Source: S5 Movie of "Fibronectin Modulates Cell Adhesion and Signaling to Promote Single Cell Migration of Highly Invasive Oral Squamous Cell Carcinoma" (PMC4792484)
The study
The authors place two human OSCC cell lines, one low invasive with high E-cadherin (Cal27) and one highly invasive with low E-cadherin (SCC25), on or in different matrix components, and study their migration, adhesions and RhoGTPase signalling.

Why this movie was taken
It is part of the 3D migration tests, here with the highly invasive, low E-cadherin line (SCC25). Cells were embedded in collagen gels and filmed at an intermediate focus position. Three rows: collagen only, 1.2 mg/ml (top, green label); collagen + laminin, 10 µg/ml (middle, blue label); collagen + fibronectin, 10 µg/ml (bottom, red label). Left column: transmitted-light images, labelled DIC in the frames (the methods describe phase microscopy with a 10x objective); no fluorescent marker. Right column: tracks of selected cells, made by manually following the nucleus; the meaning of the grey shades is not stated. One frame every 10 min; the printed clock runs from 01:00 to 24:50 (h:min). No scale bar.

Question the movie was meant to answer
Does adding laminin or fibronectin to a 3D collagen gel affect how these cells migrate, and if so, how?

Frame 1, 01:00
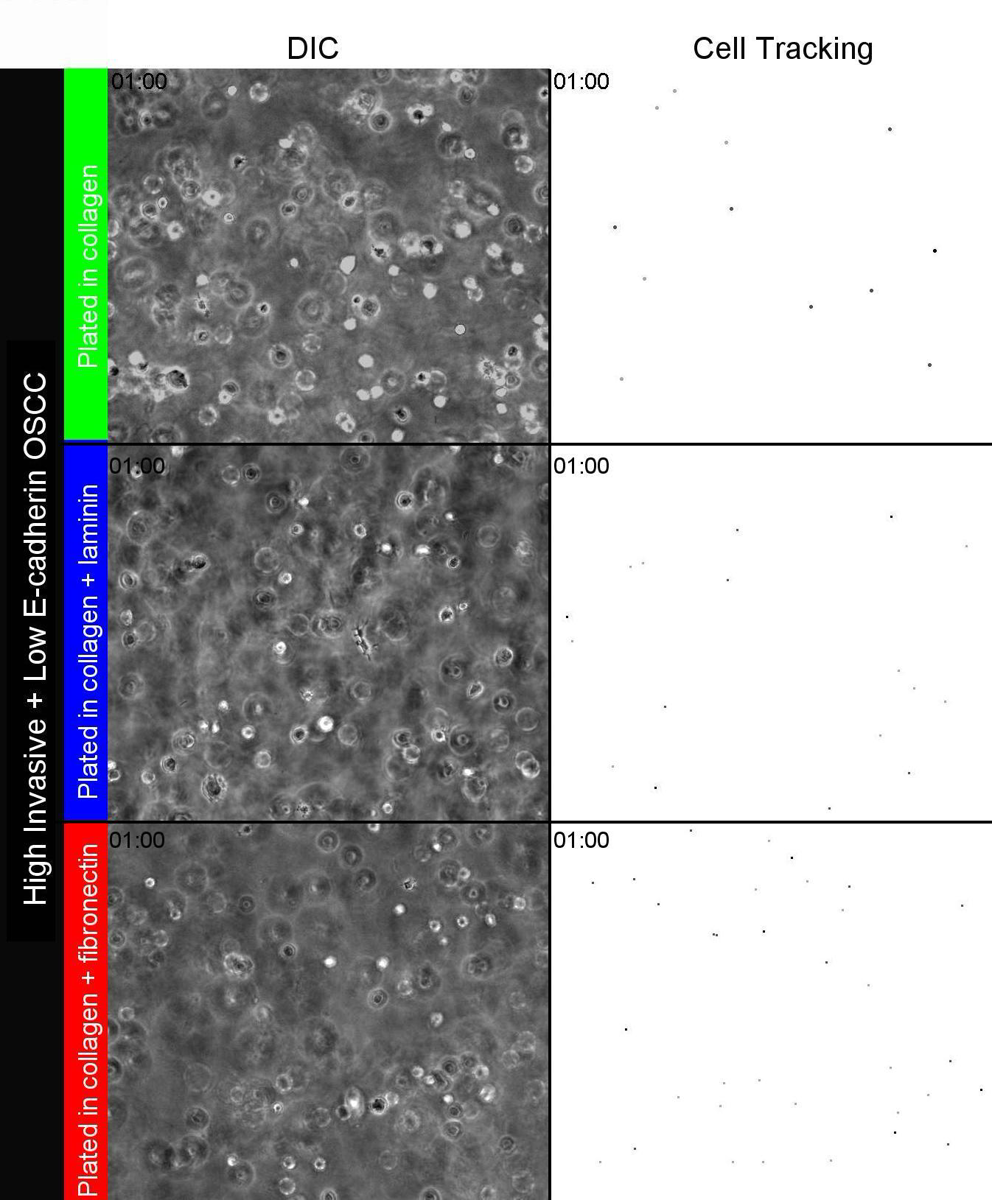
SCC25 carcinoma cells sit suspended in a three-dimensional collagen I network, either alone or supplemented with laminin or fibronectin. With little E-cadherin holding neighbours together, such cells can in principle travel singly. In other 3D systems, a carcinoma cell extends an actin-driven protrusion (Rac/Cdc42), grips fibres through integrins, and pulls its body and nucleus through the pores by RhoA-driven actomyosin contraction, sometimes cutting fibres with proteases. Collagen is bound mainly by α2β1, laminin by α3β1 and α6 integrins, and fibronectin by α5β1 and αv integrins. Each added ligand could therefore change adhesion, traction and Rho-family signalling, and so speed or persistence; the experiment asks whether it does.

At 01:00 most cells have hardly begun to engage the matrix: nearly all are round, as expected soon after detached cells are embedded. There are exceptions. Near the centre of the laminin gel a cell or touching pair is already drawn out to about two cell diameters with branched arms, and on the left of collagen alone a smaller cell is ragged and pointed. Most cells are single, with a few touching or in small clumps, notably in collagen alone. Sharp cells lie among blurred, ringed ones because they occupy different depths, so movement along the optical axis will be missed. Each tracked nucleus is still a point, the starting position, so no matrix effect can be judged yet.

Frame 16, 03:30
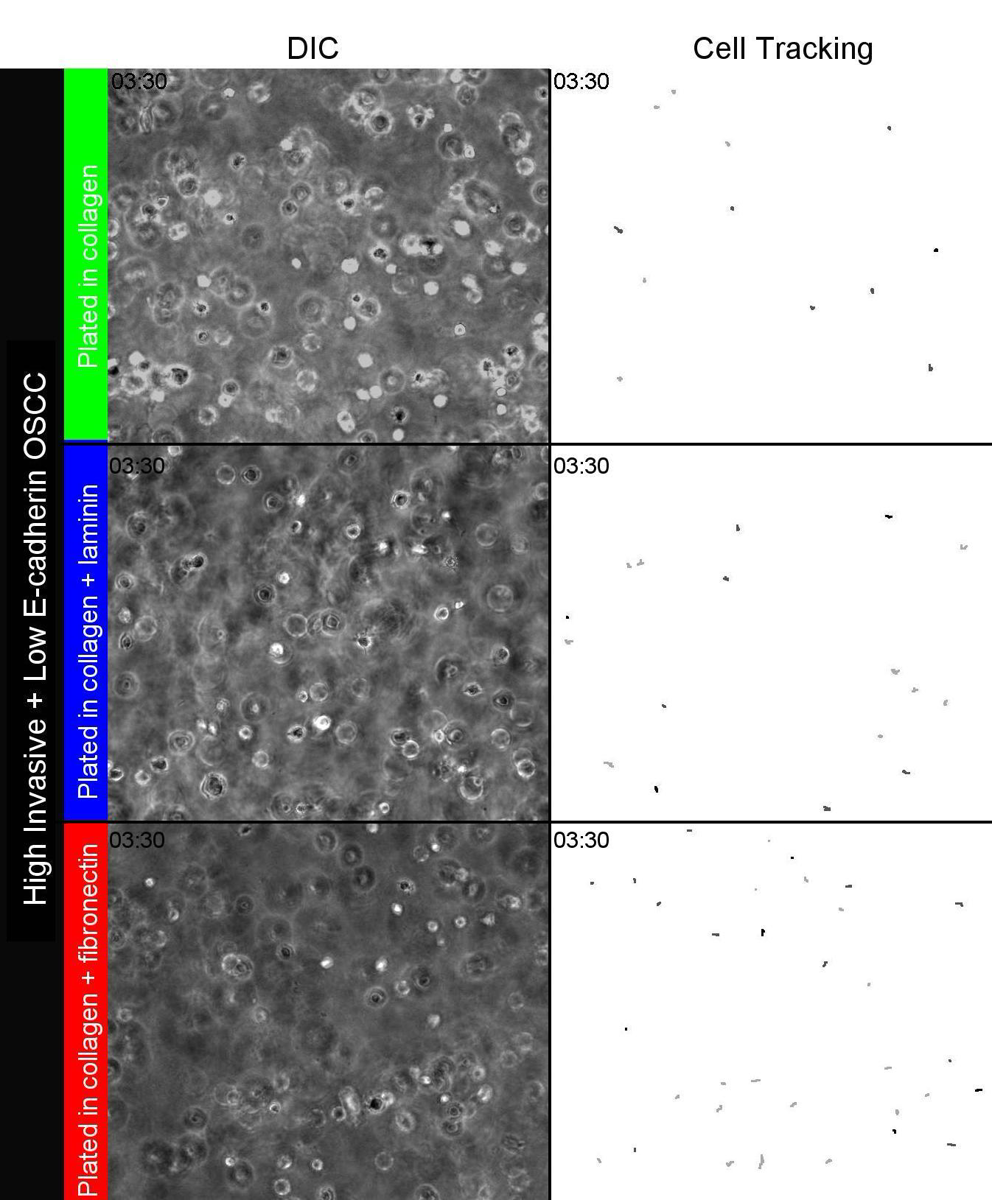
The SCC25 cells are still mostly in a lag phase. After two and a half hours nearly all remain round in all three gels, and the few that began with arms have drawn them in: the long cell near the centre of the laminin gel is shorter by 02:30 and compact and spiky by 03:30, and the ragged cell on the left of collagen alone is also compact. Early arms therefore gave no lasting hold. Tracked nuclei have left only short marks, the longest about half a cell diameter.

Much of that is passive. Most marks in the laminin gel lean the same way, and the whole field shifts with them by about a fifth of a cell diameter, mostly before 02:00. The fibronectin gel shifts the same way by slightly less, up to about 03:10, while collagen alone stays put. Settling gels are carrying cells, so these displacements cannot all be counted as migration. The rest could be small wobbling of rounded cells as cortical actomyosin contracts.

Newly embedded cells probably need time to build integrin adhesions and polarise their actin; in other collagen gels this commonly takes hours. Neither ligand has visibly shortened that delay.

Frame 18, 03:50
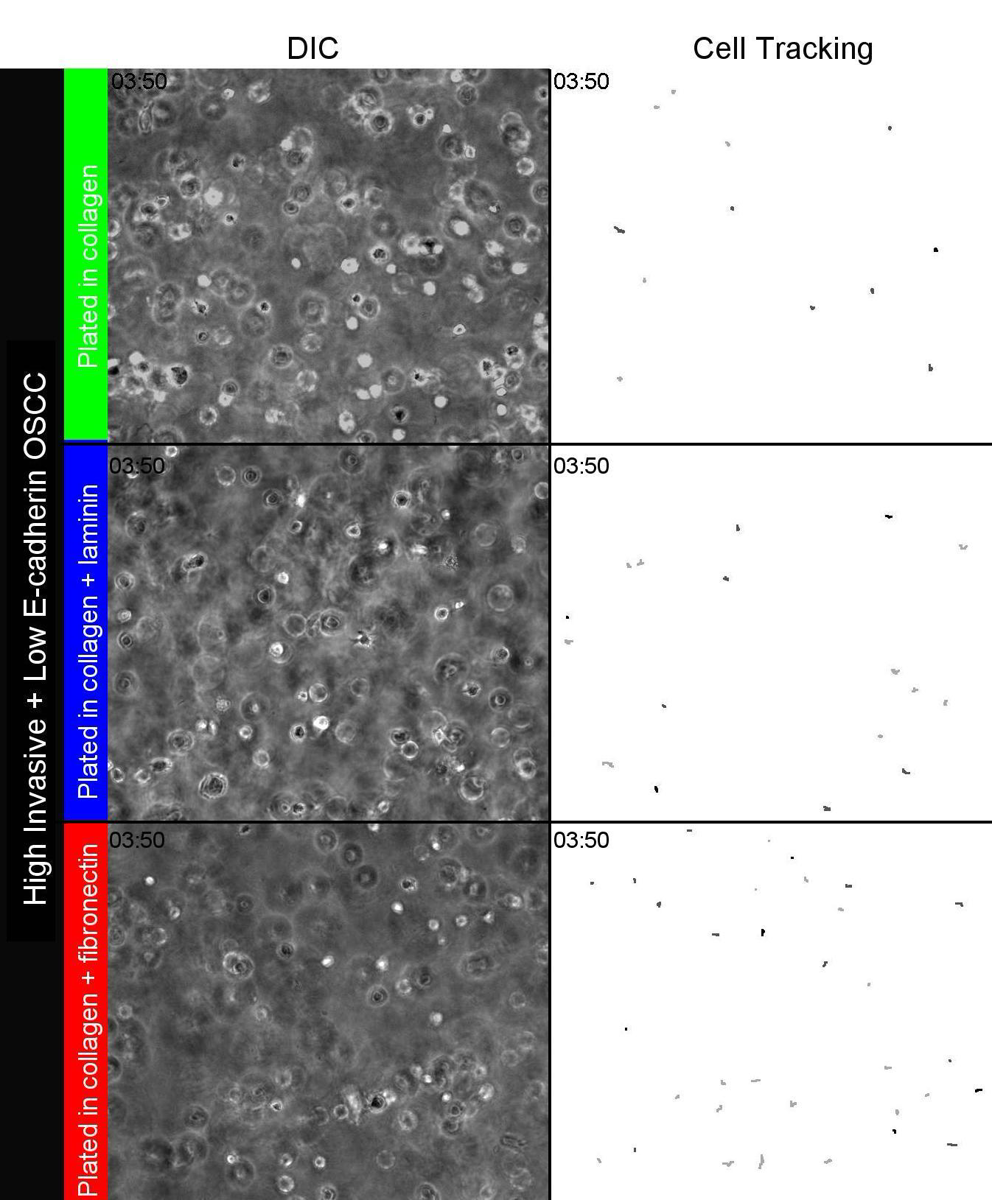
The SCC25 cells remain in the lag phase. Over these 20 minutes the tracked nuclei add almost nothing to their paths in any of the three gels, and nearly all cells stay round and in place. The exceptions are the untracked spiky cell near the centre of the laminin gel and the small ragged cell on the left of collagen alone: both keep short points around a compact body, probably probing nearby fibres, but neither moves along them.

In the laminin gel, several cells change in sharpness and brightness without moving sideways. This is better explained by a small shift in depth, of the gel or the focus, than by a change in cell shape. The shared sideways displacement noted earlier in that gel has also nearly stopped, which fits passive settling better than migration. The fibronectin gel gives one more small shift as a whole, under a tenth of a cell diameter, at 03:50.

Adhesion and polarity are probably still being built, which these images cannot show directly. So far neither laminin nor fibronectin gives a visible migratory advantage.

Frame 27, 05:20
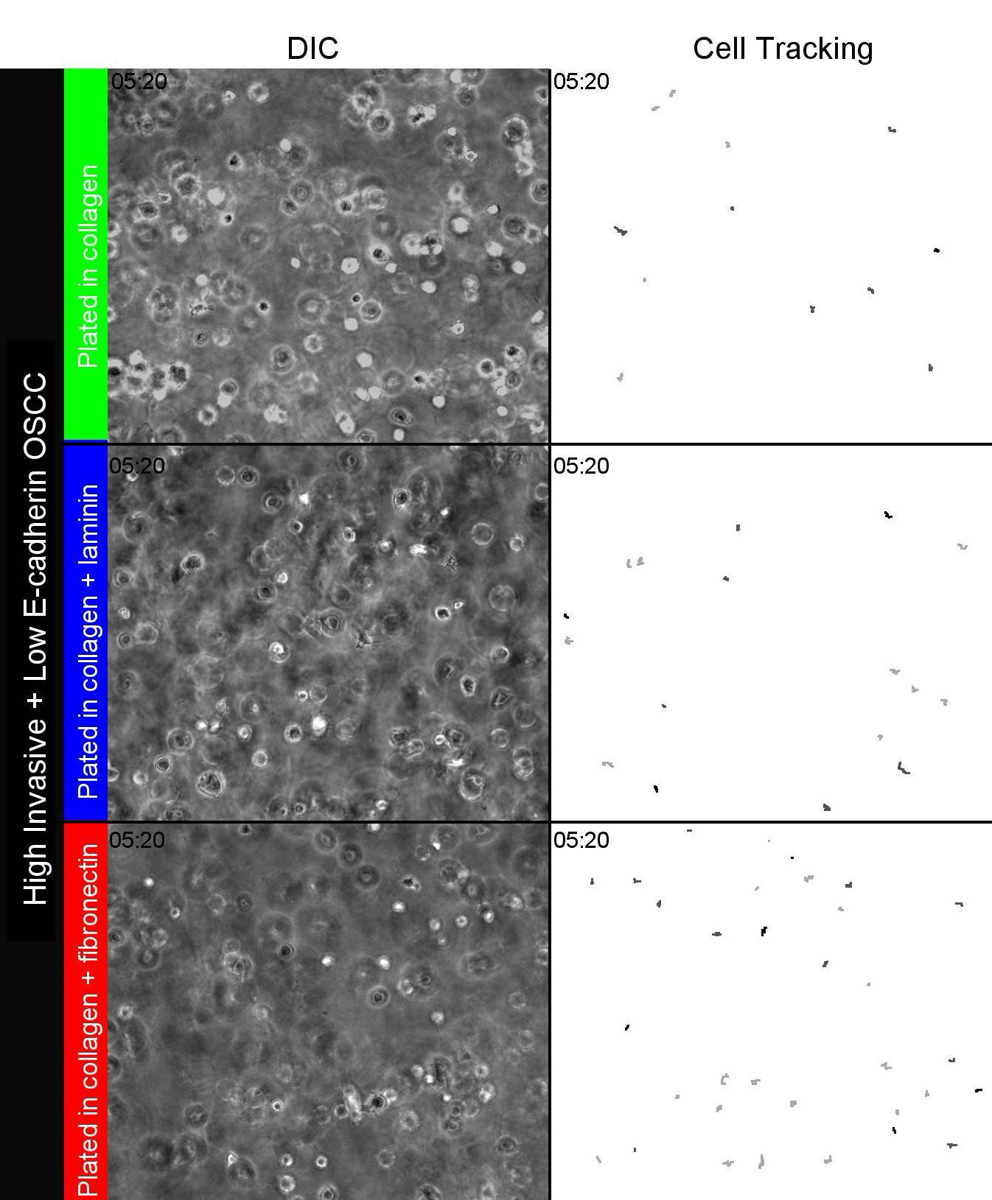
The SCC25 cells are still mostly in the lag phase, and most of the small steps of these 90 minutes cannot be credited to migration. Paths lengthen by only a fraction of a cell diameter, and within each gel they tend to share a direction: in fibronectin 19 of 34 nuclei shift toward the upper side and only 2 the other way, the same way the whole gel moved around 03:50; in laminin 9 of 17 shift together, and in collagen alone 7 of 12 go the opposite way. Gels creeping as they settle, or imprecise marking, would produce this; separate cells crawling would not. One nucleus near the lower right of the laminin gel moves further than its neighbours.

In collagen alone, the small ragged cell on the left puts its arms out again from about 04:10 and is drawn out thin and pointed by 05:20. It was compact at 03:30, so it is a living cell re-extending protrusions between fibres rather than debris coming into focus. In the laminin gel, a touching pair, tracked from the start as two nuclei, squeezes together and looks like one compact cell.

A few cells can extend, but traction seems too weak or unpolarised to carry nuclei through pores. No matrix has a convincing lead.

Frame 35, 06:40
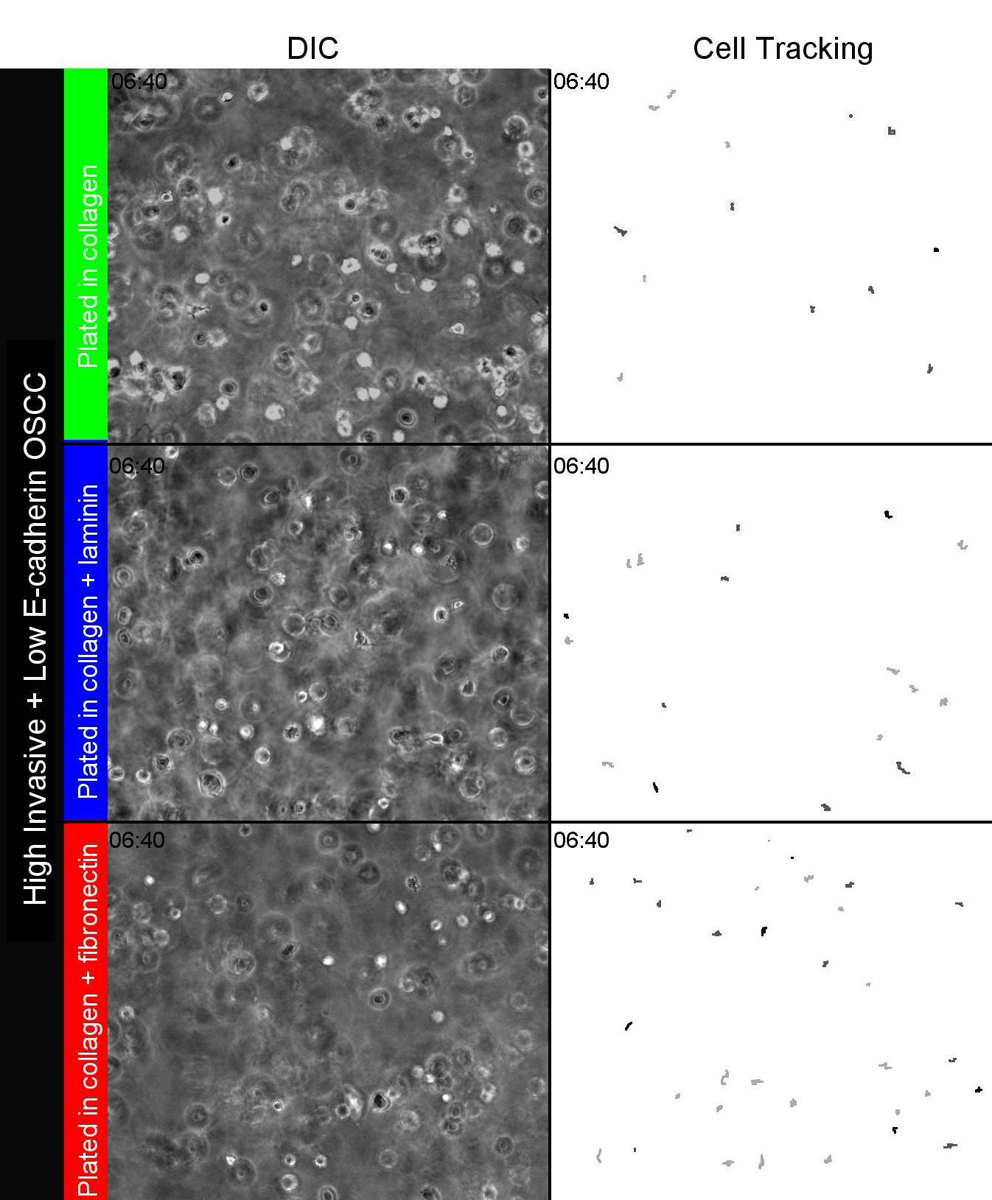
The SCC25 cells still show little net migration, but a few seem to be loosening from the rounded state. Over these 80 minutes most tracked paths barely lengthen. In the fibronectin gel, two nuclei on the left make small steps, still less than a cell diameter. The new point in collagen alone is a cell newly added to the tracking, not a migration event.

Shape changes more than position. In the laminin gel, the compact form at the upper left separates again into two bodies by about 06:20; both nuclei were tracked from the start, so these are touching neighbours easing apart, not a division. A narrow, teardrop-shaped cell appears at the lower right and could be extending along fibres, though a change of depth could look similar. The armed cell on the left of collagen alone keeps its points without travelling.

Actin-driven probing probably precedes the adhesion and coordinated contraction needed to move the nucleus. Shape changes are too few and ambiguous to credit laminin, and no gel has a clear migratory lead.

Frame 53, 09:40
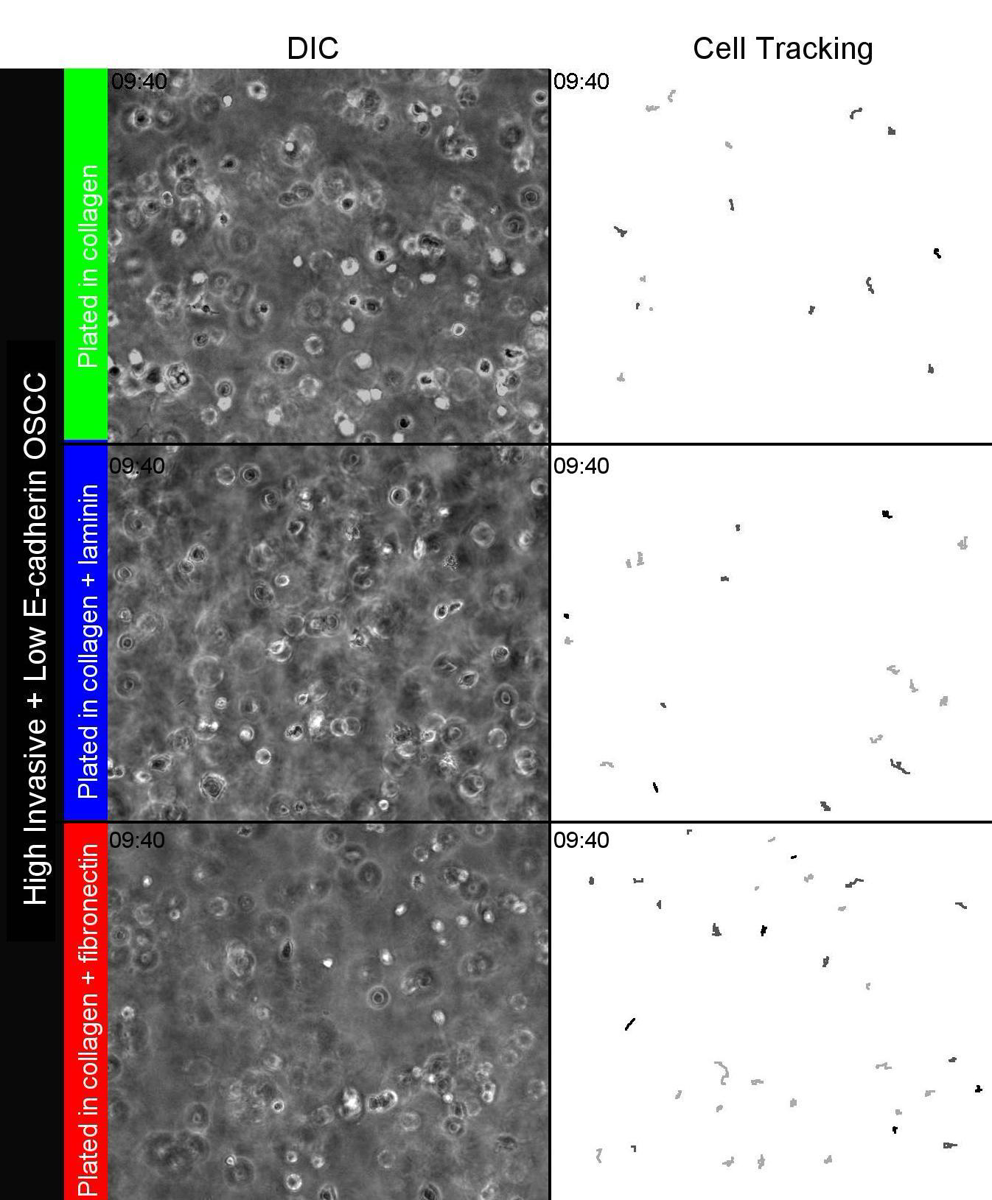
An SCC25 cell divides inside collagen alone, and this is the clearest event so far. The armed cell on the left withdraws its points by about 07:40, rounds up, holds two dark masses by 08:00 and is two-lobed at 08:10. By 08:30 two daughters lie side by side, and by 09:00, when a track begins on each, both have put out new arms. They elongate away from each other by 09:10. So the cell gave up its grip to round for mitosis, and its daughters regained protrusions within an hour, far faster than cells freshly embedded in the gel. Probably they inherit integrins already in use and fibres their mother had loosened or aligned.

Most cells remain slow, but a minority make real steps. In collagen alone, the upper-right nucleus added after the start covers more than half a cell diameter. In fibronectin, two nuclei, one at the upper right and one in the lower half, extend their paths to about one diameter or more. In laminin, the lower-right nucleus also advances by about half a diameter, and a few others by slightly less. At this pace traction is probably brief and poorly polarised.

The narrow lower-right cell in laminin has become compact again, so its extension was not sustained. No matrix has an established lead.

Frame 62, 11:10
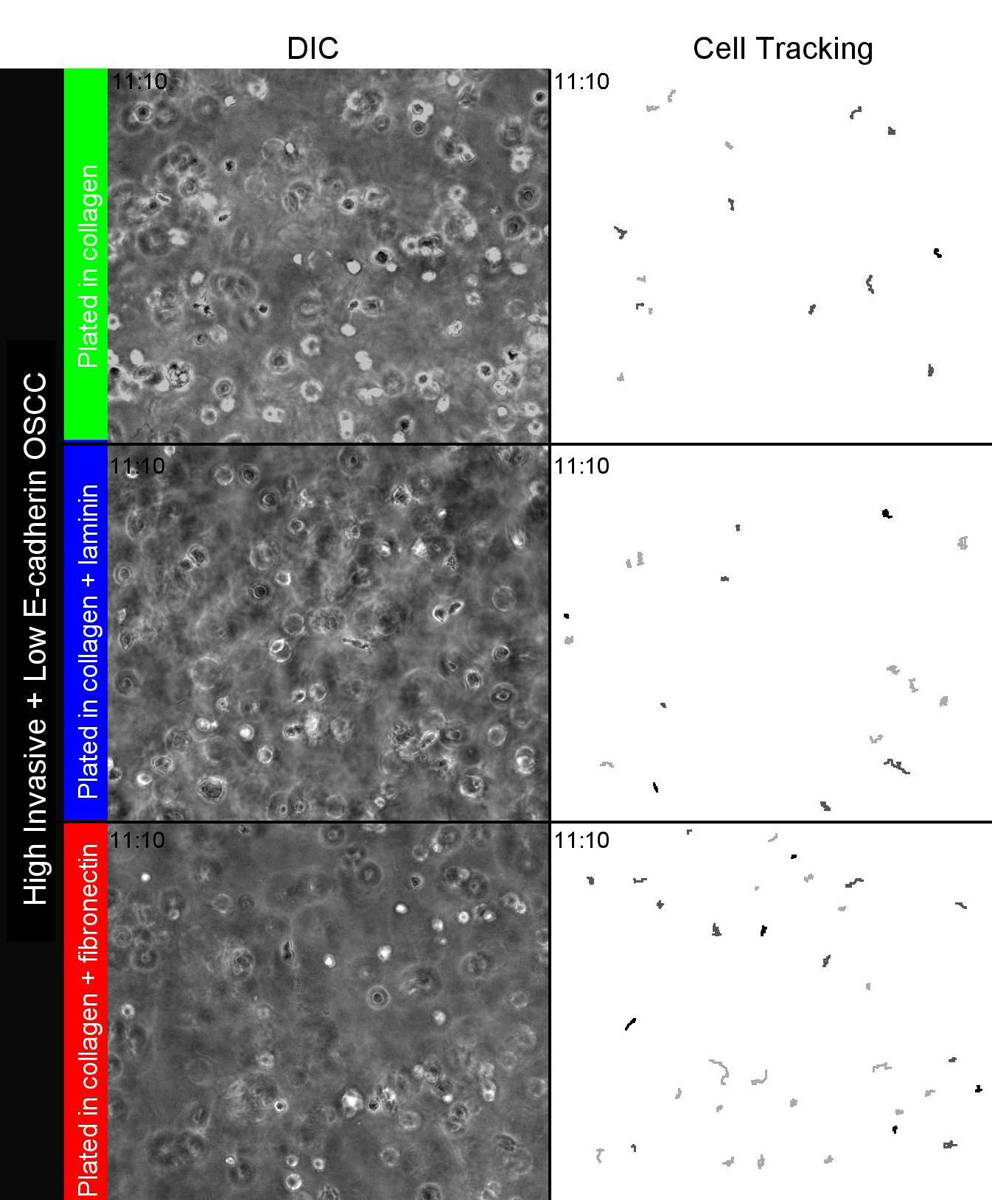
The SCC25 cells still probe more than they travel. Over these 90 minutes the collagen-alone paths barely lengthen. In the fibronectin gel, a nucleus in the lower half steps by about three quarters of a cell diameter, and two others by a third of one. In laminin, the lower-right nucleus continues its earlier slow movement. Most neighbouring tracks hardly change, so these look like individual steps rather than gel drift, probably brief gains in traction that are not yet sustained.

In collagen alone, the two daughters on the left draw closer and shorten their arms, forming one compact, two-bodied profile without travelling. Their protrusions have probably failed to hold adhesions able to pull the bodies apart. A bright, rounded cell near the bottom appears two-lobed by about 11:00, possibly dividing, although overlapping neighbours or a depth change could look similar.

In laminin, the armed cell near the centre, present since the start and compact and spiky for much of the time, is now stretched into a thin, ragged rod, probably along fibres. It is not tracked and stays at its site, so shape change again outruns displacement. One moving nucleus does not show a laminin effect, and the fibronectin steps remain few.

